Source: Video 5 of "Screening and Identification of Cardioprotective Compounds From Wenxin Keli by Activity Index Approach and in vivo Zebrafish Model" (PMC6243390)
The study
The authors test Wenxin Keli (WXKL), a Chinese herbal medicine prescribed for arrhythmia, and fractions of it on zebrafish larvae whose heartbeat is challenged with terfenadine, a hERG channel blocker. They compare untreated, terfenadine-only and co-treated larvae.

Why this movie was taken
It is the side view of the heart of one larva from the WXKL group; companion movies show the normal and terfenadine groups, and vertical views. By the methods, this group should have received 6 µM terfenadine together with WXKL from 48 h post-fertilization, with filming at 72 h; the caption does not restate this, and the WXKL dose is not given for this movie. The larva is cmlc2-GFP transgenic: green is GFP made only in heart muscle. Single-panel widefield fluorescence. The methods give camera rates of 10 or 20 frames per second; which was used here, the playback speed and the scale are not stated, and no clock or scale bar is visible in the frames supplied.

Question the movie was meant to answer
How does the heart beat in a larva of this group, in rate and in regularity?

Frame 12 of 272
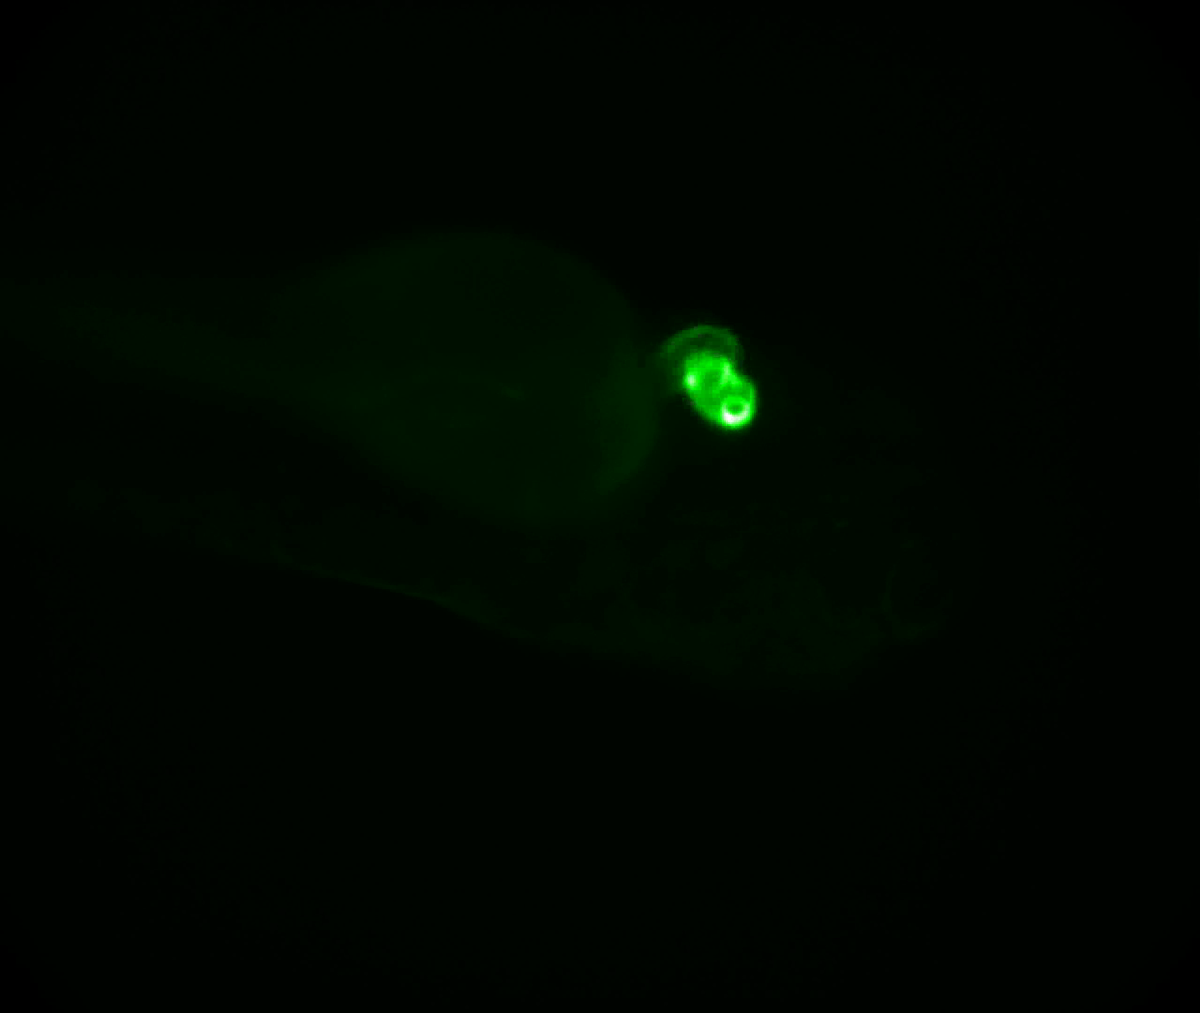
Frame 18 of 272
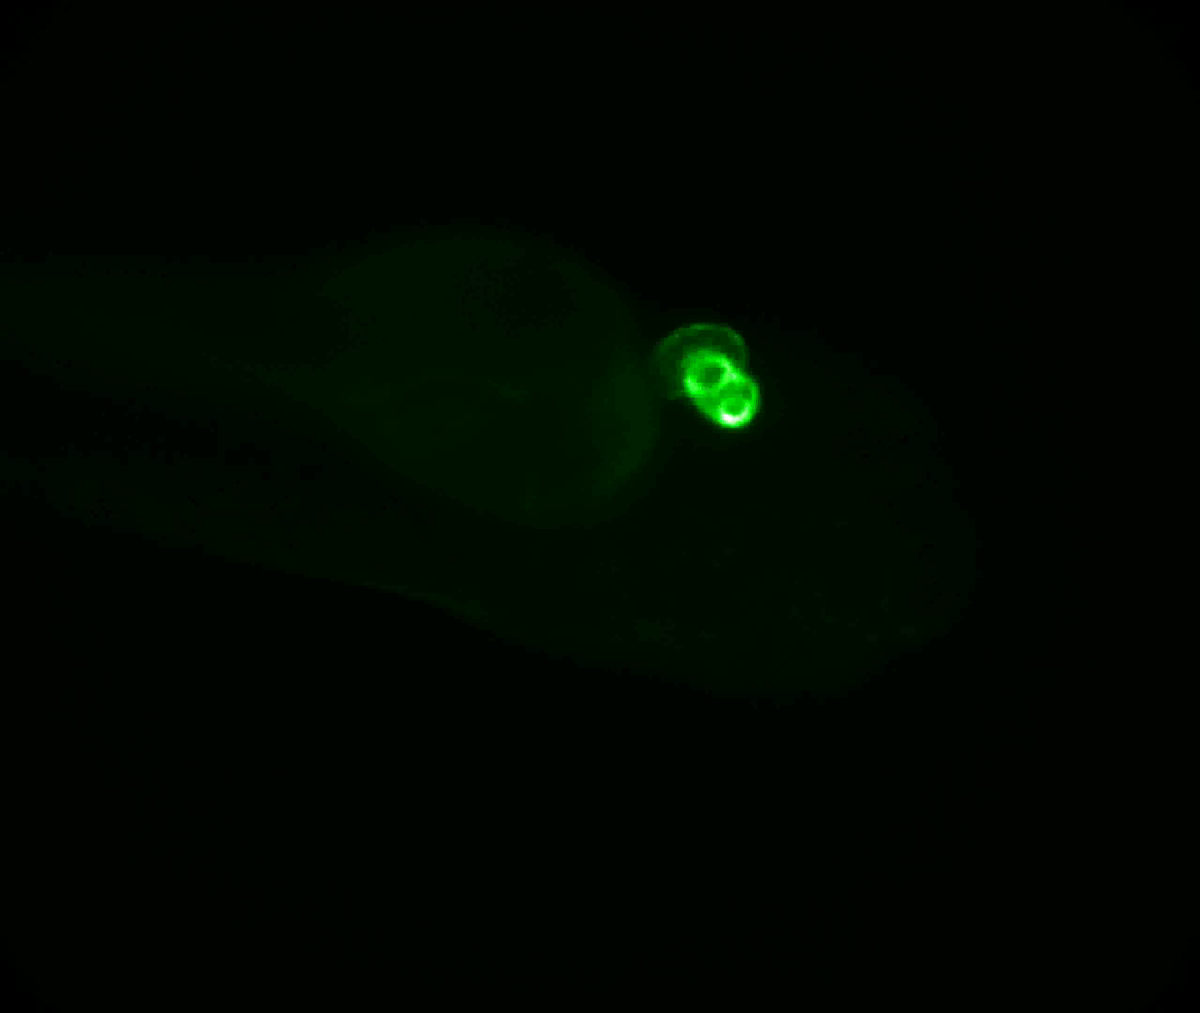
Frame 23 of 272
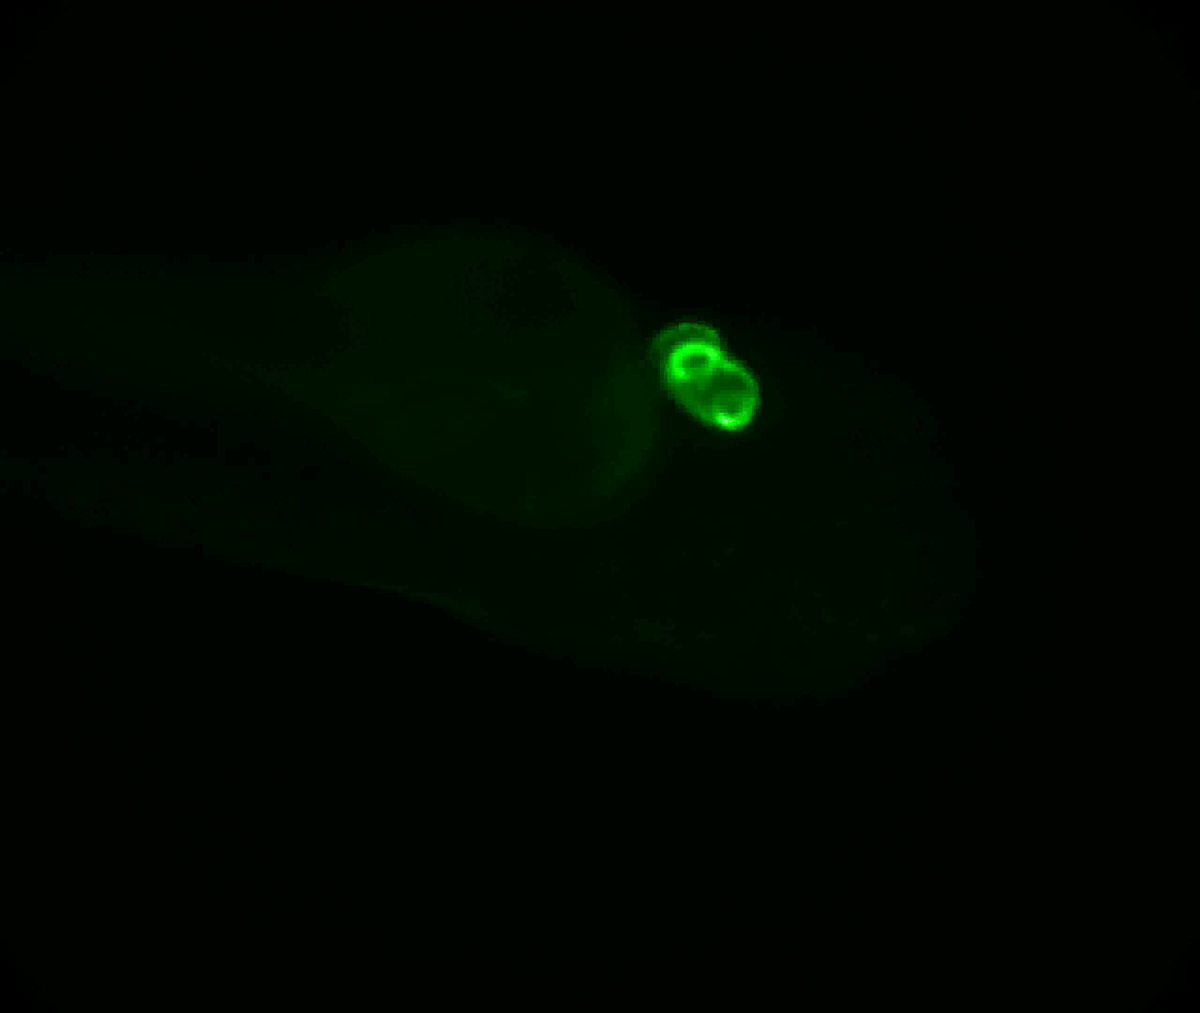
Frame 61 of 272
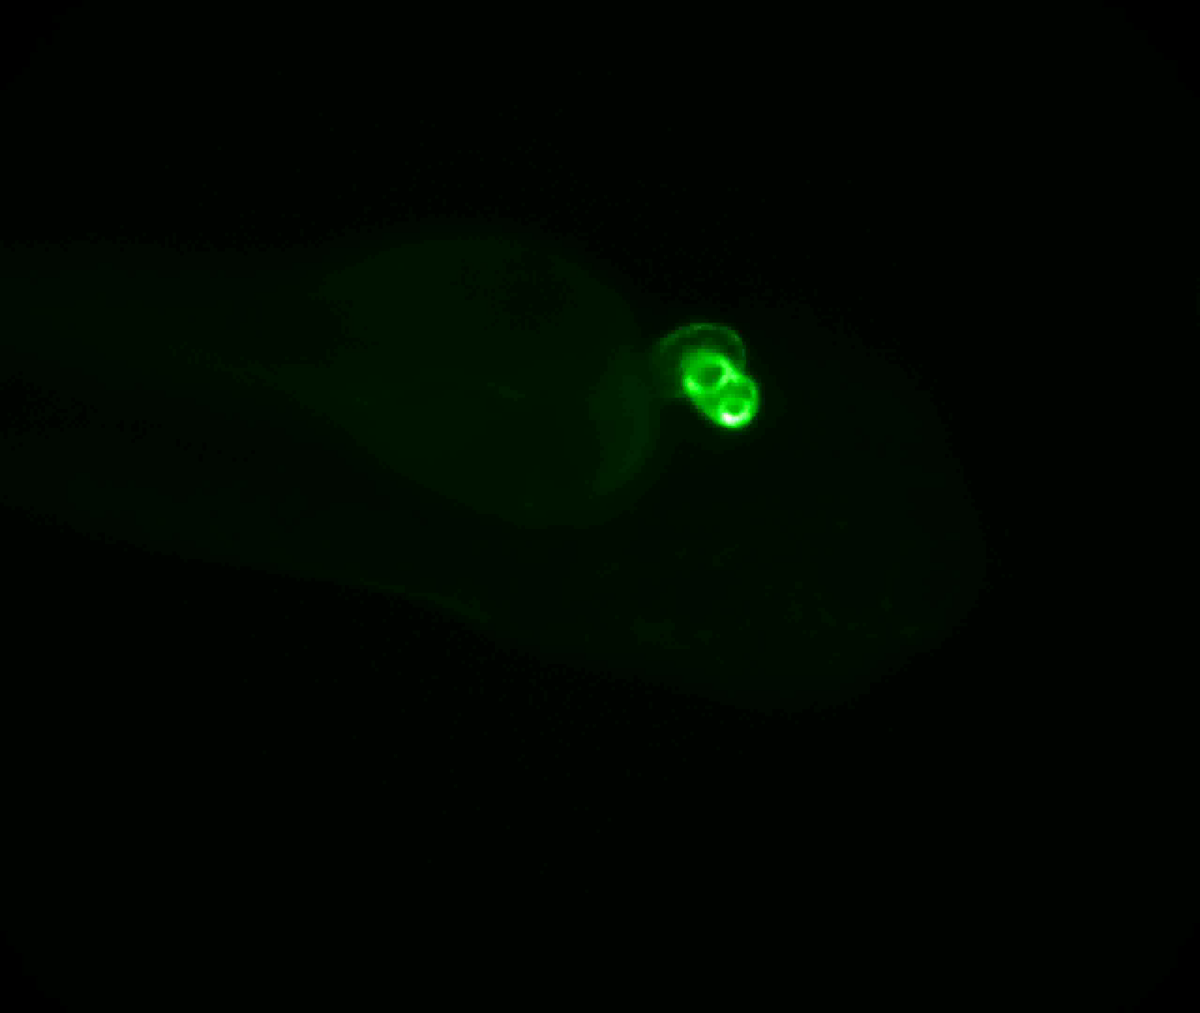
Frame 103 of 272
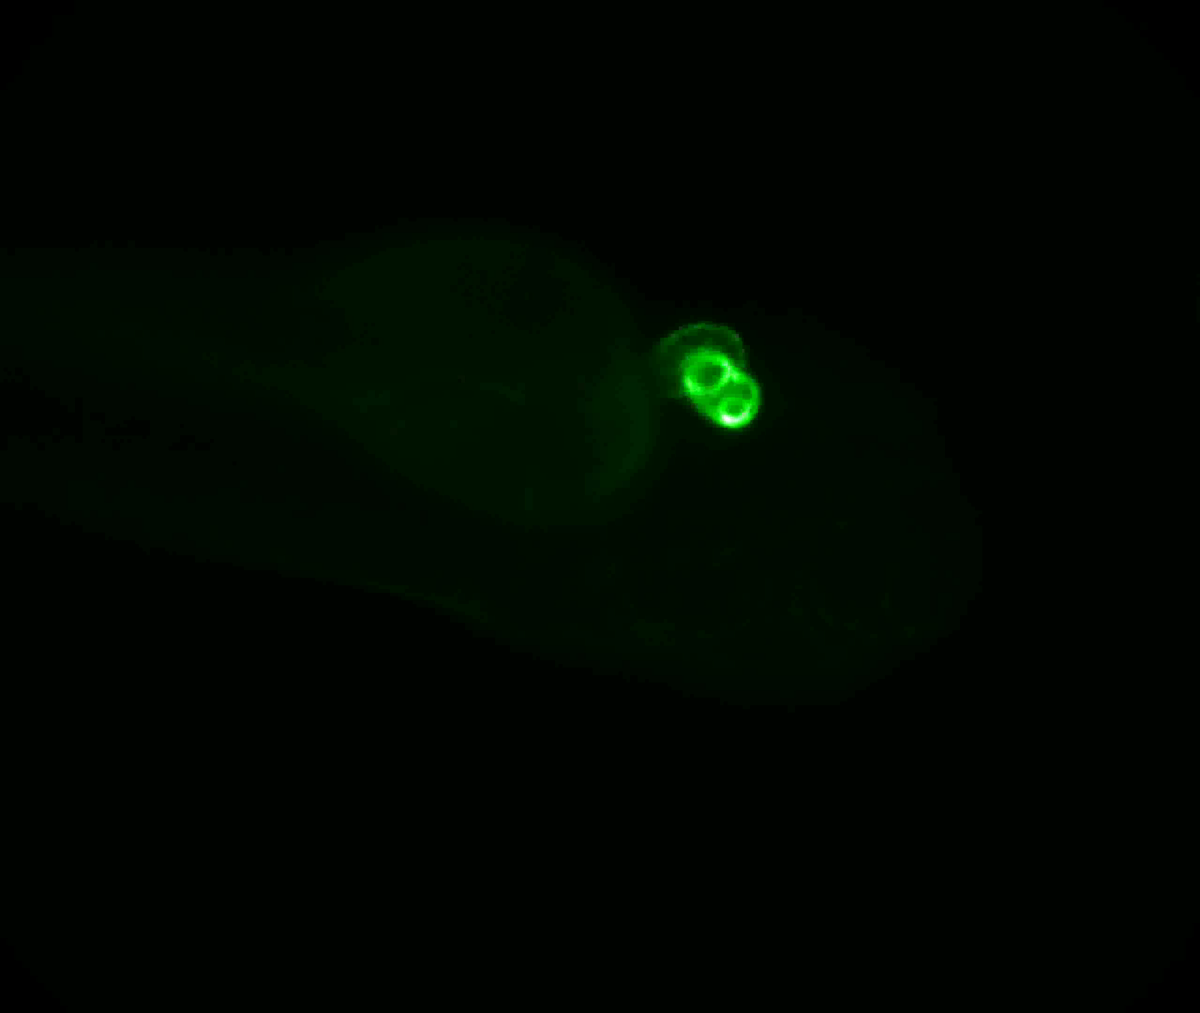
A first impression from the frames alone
A weaker atrial stroke, unanswered by the ventricle, in every cycle: locked two-to-one conduction. Seen: in all 13 cycles the atrial arc draws in and brightens about half a cycle after its main stroke (near 12, 34, 54, 75, 97, 118, 139, 161, 180, 202, 221, 243, 265), and no full ventricular contraction follows. The kymograph shows narrow mid-cycle changes between the tall filling bands. Known: hERG block in zebrafish can produce two-to-one atrioventricular block. Inference: this ventricle is slow because it drops alternate beats, while the pacemaker is nearly normal. The ratio never slips to 1:1 or 3:1, so a single ventricular heart-rate count would call this heart simply 'slow and regular' and miss the conduction defect. Passive pulling by the relaxing ventricle remains possible.

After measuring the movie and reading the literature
"Stabilised" treated heart drops every second beat
In this fish larva from the drug-plus-herb group the upper heart chamber beats at a control-like pace but the lower chamber gives a full beat only every second time, so a heart that looks slow and steady still has a block between its chambers, of a kind that hERG-blocking drugs are known to cause.

What cannot be tested comes first: there is no voltage or calcium recording, so electrical block and its cause are inferred, and a very small second ventricular beat is not excluded.

What is seen is clear. In this larva the atrium narrows twice per ventricular cycle, in 13 of 13 cycles. A full ventricular contraction follows 13 of 13 main strokes and none of the 11 scorable mid-cycle strokes. With duplicate frames removed, atrial width repeats every 10.46 frames and the ventricle every 20.92. The extra stroke is not measurably weaker: its width change is 0.95 of the main one (0.80-1.13), and it comes 0.493 of a cycle later. The first reader's word 'weaker' holds only for brightness, which ventricular light contaminates.

The reader's rival was passive pulling. At equal ventricular area the atrium is 71.6 px wide at mid-cycle and 79.5 px later. Video 6, also from the WXKL group, shows the atrium in plain view: it makes two equal strokes, and the ventricular free wall moves inward after 11 of 11 alternate strokes and outward after the others. Both control movies are 1:1. Terfenadine-only Video 3 shows 12 atrial and 4 ventricular events; Video 4 could not be scored.

Some measurements go the other way. Here, bright area falls a little after every scored mid stroke (88-456 px, against 1,660-2,611 px after main strokes), and a long-extent measure also falls in 10 of 11. In Video 6 the ventricle also moves at the atrial period. Atrial wall light and tugging are likely reasons, but a tiny second beat would look similar. I lowered my probability to about 88%.

The atrial period is close to the controls' (10.46 against 10.6 and 9.75 frames), so in this larva the slow ventricle reflects unanswered strokes rather than a slow pacemaker. The ventricle is still largely contracted when the stroke goes unanswered, which fits refractoriness under hERG block; this mechanism is untested.

The physiology is known. PMC8533351 reports the same ratio and a contracted ventricle under terfenadine; PMC3620317 and the review PMC7844309 report the 2:1 block. The source paper names block in terfenadine-only larvae, says WXKL stabilised the rhythm, and counts ventricular beats. The middle WX trace of Fig. 3B has an uncommented mid-cycle step; the supplement text adds nothing.

What is left is narrow: both WXKL-group movies, perhaps of one fish, show regular but incomplete conduction that a ventricular count cannot tell from slowing. Whether WXKL shifts 3:1 to 2:1 is untested.

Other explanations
1) Mechanical alternans, a very small second ventricular beat with 1:1 electrical conduction (about 8%). For: small area and extent falls after mid strokes and atrial-period ventricular motion in Video 6. Against: brightness does not rise after 11 of 11 scored mid strokes, ventricular area rises at them, and the Video 6 free wall moves outward after 11 of 11 unanswered strokes. Not excluded without electrical data.
2) Passive pull by the relaxing ventricle (about 2%). At matched ventricular area the atrium is 71.6 px wide at mid-cycle and 79.5 px later (7 vs 13 images, p=3e-5). The test does not control relaxation speed. Video 6 shows full strokes of a clearly visible atrium.
3) 1:1 with half-cycle delay, the late narrowing being passive (about 1%). Against: two strokes of equal depth here and in Video 6 (ratio 0.93, 0.81-1.06). For: the main stroke is partly hidden by the swelling ventricle here, and the roof does not drop at it.
4) Blocked atrial premature beats (about 1%). These should come early; spacing is even in both movies (0.493; 0.505, CI 0.491-0.521).
5) Codec or duplicate-frame artefact (<1%). Refresh period is 12 frames, not 10.46 or 20.92.
6) As to cause: sodium- or calcium-channel conduction failure instead of hERG refractoriness (about 20%); not separable here, and the source discussion cites terfenadine block of I_Na.

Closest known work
NEAREST: PMC8533351 (opened, passages): zebrafish larvae in 10 µM terfenadine for 24 h; atrioventricular rate ratio 0.51, 2:1 block in 94%, ventricle staying contracted in the missed beat. Same ratio and same contracted ventricle; differs in dose, age (from 3 dpf) and no WXKL. PMC3620317 (opened, passages): consistent, dose- and time-dependent 2:1 block in larvae with terfenadine and haloperidol, 2013; no herbal treatment. PMC7844309 (opened, passages): review; 2:1 block with many hERG blockers including terfenadine, and in breakdance mutants from a long ventricular action potential. PMC9170229 (opened, passages): similar terfenadine rescue screen of another herbal medicine, scored by heart rate; no block ratio in the passages. PMC6243390 (source, passages): block named in the model group. Left as new: only that the movies shown for the WXKL 'stabilised' group still have 2:1 conduction (2 of 2 movies); the searches listed no other paper on WXKL and zebrafish block.

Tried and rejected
First frame-difference crop missed the heart and a second used a wrong index; both replaced by a check. Ventricular area above level 110 gives false dips at maximum filling (f128, 191, 232). Atrial brightness rejected as stroke strength because ventricular light enters it. Area above 70 and long-extent measures are kept as counter-evidence though they probably include atrial wall. Ventricular height in Video 6 did not give a clean two-state trace and was not used. Video 4: atrial strokes about every 27 frames, but the ventricle moves too little over a slow drift to score a ratio. Video 2 atrial area too weak (0.18), so other traces were used. Correction to my first version: it misdescribed the search list; that search simply listed no other zebrafish paper on WXKL and block.

